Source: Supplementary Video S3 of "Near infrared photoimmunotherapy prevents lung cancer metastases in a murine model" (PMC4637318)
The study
The authors attach the light-activated dye IR700 to trastuzumab, an antibody against HER2 (conjugate: tra-IR700), and test what near infrared light does to cells carrying it, in flat culture, in 3D spheroids and in mouse lungs.

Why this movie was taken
It is part of the tests on 3D spheroids. A spheroid of mouse 3T3 fibroblasts engineered to express HER2, luciferase and GFP (3T3/HER2-luc-GFP), grown by the hanging drop method, was treated with tra-IR700 and exposed to NIR light (2 J/cm2). Single panel, DIC, greyscale; no fluorescence is shown here (a companion movie shows propidium iodide, a dead-cell stain). Flashing light in the movie is the NIR irradiation. Frames are 5 s apart, for 25 min in total. Spheroid age is not stated for this movie; no scale bar or clock is visible in the frames supplied.

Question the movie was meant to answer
Does the spheroid's appearance change after NIR irradiation, and if so how, where and how soon?

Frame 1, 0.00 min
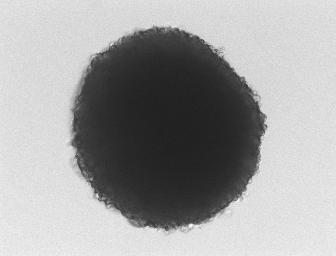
The 3T3/HER2 fibroblasts have packed themselves into a compact ball, as cells in a hanging drop do when they settle together and bind their neighbours, probably through cadherins and the matrix they secrete. The mass is so thick that almost no light passes through its centre, so only the outermost cells can be read individually: they form a thin, finely scalloped, tightly attached rim with very few loose cells around it. The surface is not perfectly smooth even now, before any light. One pale blister already bulges from the lower left margin, a few clear rounded bodies sit on the lower margin, and a tuft of tiny clear beads hangs on the upper right flank. Cultured fibroblasts bleb and shed now and then, so these belong to the baseline. The core is hidden, and DIC alone cannot prove that every cell is alive.

Each cell should carry HER2 on its plasma membrane, where tra-IR700 binds. The antibody has to diffuse inward between cells, so the outer layers have probably bound the most, and the near infrared light should also weaken with depth. Unlit conjugate is expected to be largely harmless. In flat cultures of related 3T3 cells, exciting membrane-bound IR700 makes cells swell, bleb and rupture within minutes [PMC5732807]. The experiment asks whether cells held in a 3D tissue do the same, and whether damage begins at the accessible surface.

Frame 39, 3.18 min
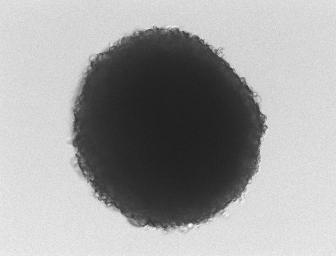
The NIR pulse has been given, and the outermost fibroblasts begin to change almost at once. The light floods the field between about 0.1 and 0.3 min, and within the next minute the band of cells just beneath the surface starts to transmit more light relative to the background; by 3.18 min the densest part of the spheroid covers roughly 3% less area. The change is smooth and progressive, with no sudden burst and no cells clearly shed. On the upper left shoulder, a faint loop at the surface rounds up by about 2 min into a distinct clear bleb.

This fits early damage to membranes that carry excited tra-IR700: water entering the cells would dilute the cytoplasm, reduce light scattering and push out membrane where it is detached from the cortex. The spheroid does not swell as a whole yet. Its outline even draws in slightly, by about 0.6% in diameter, perhaps because cells retract fine processes, or simply because the soft edge becomes more transparent. Only two frames precede the flash, so a drift that was already under way cannot be excluded, and DIC cannot show whether membranes leak. The core remains opaque, so any response there is hidden.

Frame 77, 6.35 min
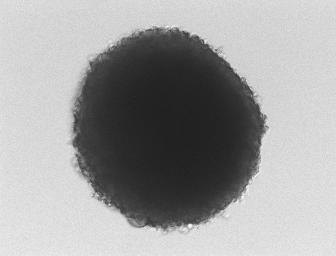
The change in the outer cell layers spreads inward while the spheroid stays cohesive. The band beneath the surface continues to transmit more light and encroaches on the opaque core, whose densest part loses about another 3% of its area, gradually and with no abrupt step. The outline stops drawing in at around 4 min and then just begins to move outward again.

Blebs behave differently from one cell to the next. The clear bleb on the upper left shoulder, large and round at 4 min, fades and shrinks from about 5 min without a visible burst, as if it deflates or is drawn back. The large pale blister on the lower left margin starts to protrude further. On the lower left rim a small dark tag works its way out from the surface from about 5 min.

The steady direction makes ordinary, reversible blebbing a weaker explanation for the whole change, although a slow focus drift could still contribute. Probably the peripheral cells are taking up water or losing cytoplasmic contents through damaged membranes, so they scatter less light. The cells evidently remain held by their neighbours and matrix, since nothing has been shed. Deeper cells could be unaffected or simply hidden.

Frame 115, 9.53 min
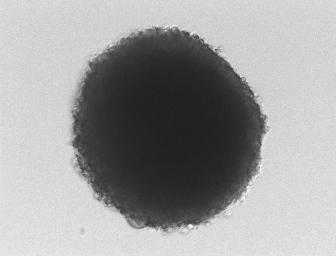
The spheroid begins to expand, and its surface layer loses a first piece of material. The outline, which had drawn in slightly, now moves steadily outward by about 0.2% in diameter, and the pale blister on the lower left margin bulges further, adding about 7% to its projecting area. The peripheral cells keep becoming more translucent, most evidently under the upper and left surfaces. Outward growth together with clearing fits cells that take up water through damaged membranes, and the blister behaves like a membrane sac under pressure. The clear bleb on the upper left shoulder, by contrast, has gone and leaves a dark notch, so not every bleb persists.

The small tag on the lower left rim comes free between about 7.4 and 7.9 min and then drifts away, reaching about a fifth of a spheroid diameter by the end. Its size, similar to the rim beads, suggests a detached bleb or a small dying cell, carried passively by the medium. It was probably held only by weakened membrane or adhesions, although loose debris dislodged by a current could look the same. One lost fragment is not general disintegration: most adhesions and matrix evidently hold, and the core remains unreadable.

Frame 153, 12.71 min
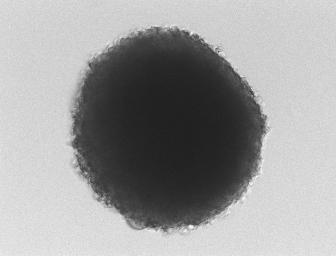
The spheroid keeps expanding slowly and evenly while its cells stay together. Its outline moves out by about another 0.3% in diameter and by 12.71 min has regained its starting size after the early drawing-in. The large blister on the lower left margin continues to bulge, adding roughly 7% to its projecting area, and does not burst. Cells beneath the surface become a little more translucent, but this clearing is now slower than in the first minutes. Clearing and expansion therefore run on different time courses: optical dilution of the outermost cells comes early, while swelling of the whole layer builds up later. If water is entering through damaged membranes, uptake evidently has not finished.

The detached fragment drifts on and leaves the field just after 10 min, and no second one follows it, so the earlier loss looks like an isolated event. On the upper right shoulder a rounded surface cell stands clear of the rim. It was already a low dome earlier, so it may be rounding up or loosening, but it stays attached.

Matrix and remaining junctions probably keep even damaged cells in place, so cohesion does not show that the cells are alive, and the opaque core still gives no information.

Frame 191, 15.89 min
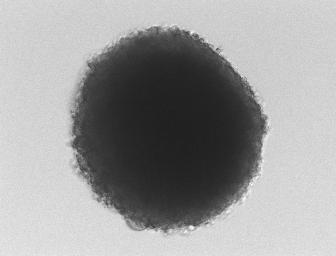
The spheroid is still swelling, gently and without shedding. Its outline moves out by about another 0.3% in diameter, at much the same pace as before, and now exceeds the starting size. Surface cells that can be followed move outward with it along the lower and right sides, so this is not just a softening of the edge. The large blister on the lower left margin bulges a little further, by about 6% in projecting area. Cells under the upper and left surfaces become marginally more translucent, but the inward spread of this clearing is slowing.

Continued expansion fits water entering cells whose membranes can no longer control their volume. The slow, steady rate probably reflects cells swelling against neighbours and matrix, or damage that develops at different times in different cells. The blister has not reached pressure balance with the medium, or it is being carried out by swelling tissue beneath it.

The small bodies on the upper right shoulder stay attached and do not clearly enlarge, so protrusions do not all behave alike. No cell or fragment is seen leaving, and the outer layer stays coherent. DIC cannot tell whether the swelling cells are already dead.

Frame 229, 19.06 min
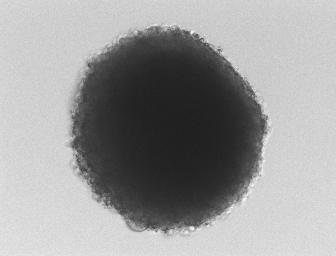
The spheroid continues to swell while every visible surface cell stays attached. Its outline moves outward by about 0.4% in diameter, as fast as at any time so far, and the large blister on the lower left margin extends further. Outward movement is found in every part of the rim that can be measured, though most along the lower side. The surviving adhesions and matrix therefore yield slowly but still carry the surface layer, whatever the state of its cells.

Clearing and bulging are not matched. Cells under the top and both upper flanks transmit marginally more light, while those inside the lower right margin transmit no more, and perhaps a little less, although that margin bulges most. Water entry through membranes damaged all around the periphery should not favour one side, unless light dose, antibody loading or matrix differed there. The spheroid as a whole also shifts very slightly toward its lower side, so settling or a small roll probably explains part of this asymmetry. A shift alone would move one side in as the other moves out, and that is not what happens.

The visible clearing is therefore nearly complete, but the swelling is not. Neither separates dead cells held in place from survivors.

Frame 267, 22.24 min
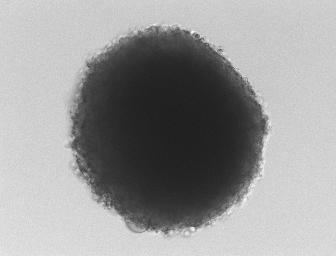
The spheroid goes on expanding at its slow, even pace, by about 0.4% in diameter over these three minutes, and no surface cell is seen to leave. Adhesions and matrix still bind the outer cells together whatever their condition. Further clearing beneath the surface is now very slight, so what changes is mainly volume and no longer optical density.

The large blister on the lower left margin advances again and its outer part looks paler. Its projecting area grows by about 4%, so growth and thinning of its contents go together, as expected if water enters a membrane-bound sac. It may also be lifted by the swelling cells at its base. The clear rounded bodies on the lower margin are carried outward with the rim. The dark-ringed body on the upper right shoulder, probably a rounded surface cell, keeps its form and its attachment.

No second wave of blebbing or shedding has followed the early changes at the rim. The steady expansion fits continuing water uptake in the accessible outer cells, restrained by their surroundings. A deeper contribution from the opaque core cannot be excluded, since swelling there would also push the rim outward.

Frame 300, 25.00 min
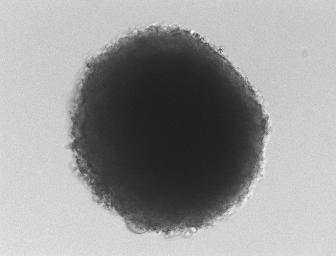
The spheroid ends the movie still slowly swelling, with its surface layer intact. In the last three minutes its outline gains about another 0.3% in diameter, and the large blister on the lower left margin, still attached, reaches its greatest extent. The dark-ringed body on the upper right shoulder keeps its place. A faint small body enters from outside the field at about 24.7 min and drifts toward the spheroid, so it was not shed from the visible rim in this interval.

Overall, the outer fibroblasts cleared fastest in the first ten minutes after the NIR pulse, while the outline first drew in by about 0.6% in diameter and then, from about 4 to 5 min, expanded steadily to roughly 2% above that minimum, or 1.4% above its starting diameter. The blister's projecting area grew by about half, and only one small fragment came off. This fits membrane damage and gradual water uptake in cells that matrix and adhesions still hold together. It is not proof: there is no unirradiated spheroid for comparison, and slight settling or focus drift could contribute. Whether the surface cells are dead, and how deep any damage goes, needs the propidium iodide signal.

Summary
The 3T3/HER2 fibroblasts form a compact spheroid held together by adhesions and matrix. Tra-IR700 should bind HER2 on their membranes. In flat cultures, excited IR700 makes related 3T3 cells swell by up to about 30%, bleb and rupture within minutes [PMC5732807]. The NIR pulse falls between about 0.1 and 0.3 min. Two responses with different time courses follow. First, the cells beneath the surface become more translucent, starting within about a minute and fastest in the first ten minutes; the densest part of the spheroid finally covers about 13% less area. Second, the outline draws in slightly, by about 0.6% in diameter at 4 min, then expands steadily to the end, reaching about 1.4% above its starting diameter and 2% above the minimum (4% in area). A blister on the lower left margin, present before the light, extends its projecting area by about half. One bleb on the upper left shoulder rounds up by 2 min and fades between about 5 and 8 min, and one small fragment detaches at about 7.4–7.9 min. The cells otherwise stay attached. The background dims steadily, so a brighter lamp does not explain the clearing. The core stays unreadable.

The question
The movie answers in large part. Appearance does change after the NIR pulse: the rim clears within about a minute, and from about 4–5 min the whole spheroid balloons slowly and is still growing at 25 min. Clearing is peripheral; expansion shows all around the rim, most on the lower side, without general shedding or collapse. The sequence fits damaged membranes admitting water, with neighbours and matrix restraining the swelling. In the companion movies of treated cells, a single flat fibroblast inflates a clear bleb within a few minutes of the light, and another treated spheroid takes up propidium iodide in rim cells by about 3 min and increasingly until its end, so membrane leakage on this time scale is plausible here too. Only two frames precede the flash and no unirradiated or antibody-free spheroid is available, so NIR causation is not proved by this movie alone, and DIC does not show cell death.

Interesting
First, the spheroid first draws in and then swells while staying cohesive. Confidence in the late swelling is moderate to good: recognisable surface features move outward with the edge over most of the rim, which simple blurring would not produce. The early drawing-in is less certain, because a clearing soft edge could mimic it. Z-stacks with conjugate-only and light-only controls, and raised medium osmolarity to oppose swelling, would test this.

Second, blebs have different fates. The lower left blister grows for about 20 minutes and pales, while the upper left bleb disappears within minutes, and the clear bodies on the lower margin, there from the start, are mainly carried outward. The blister is probably a membrane sac taking up water, although swelling tissue beneath could also lift it. A membrane dye with propidium iodide, plus loss of cytoplasmic GFP, would show which of them are sealed and which leak.

Third, clearing and expansion are uneven: clearing is strongest at the upper left, while bulging is greatest on the lower side. Antibody loading, light dose or matrix could differ locally, but the spheroid also shifts slightly toward its lower side, so settling or a small roll is a likely part of the explanation. Mapping IR700 fluorescence before irradiation, then rotating or sectioning the spheroid, would separate these.

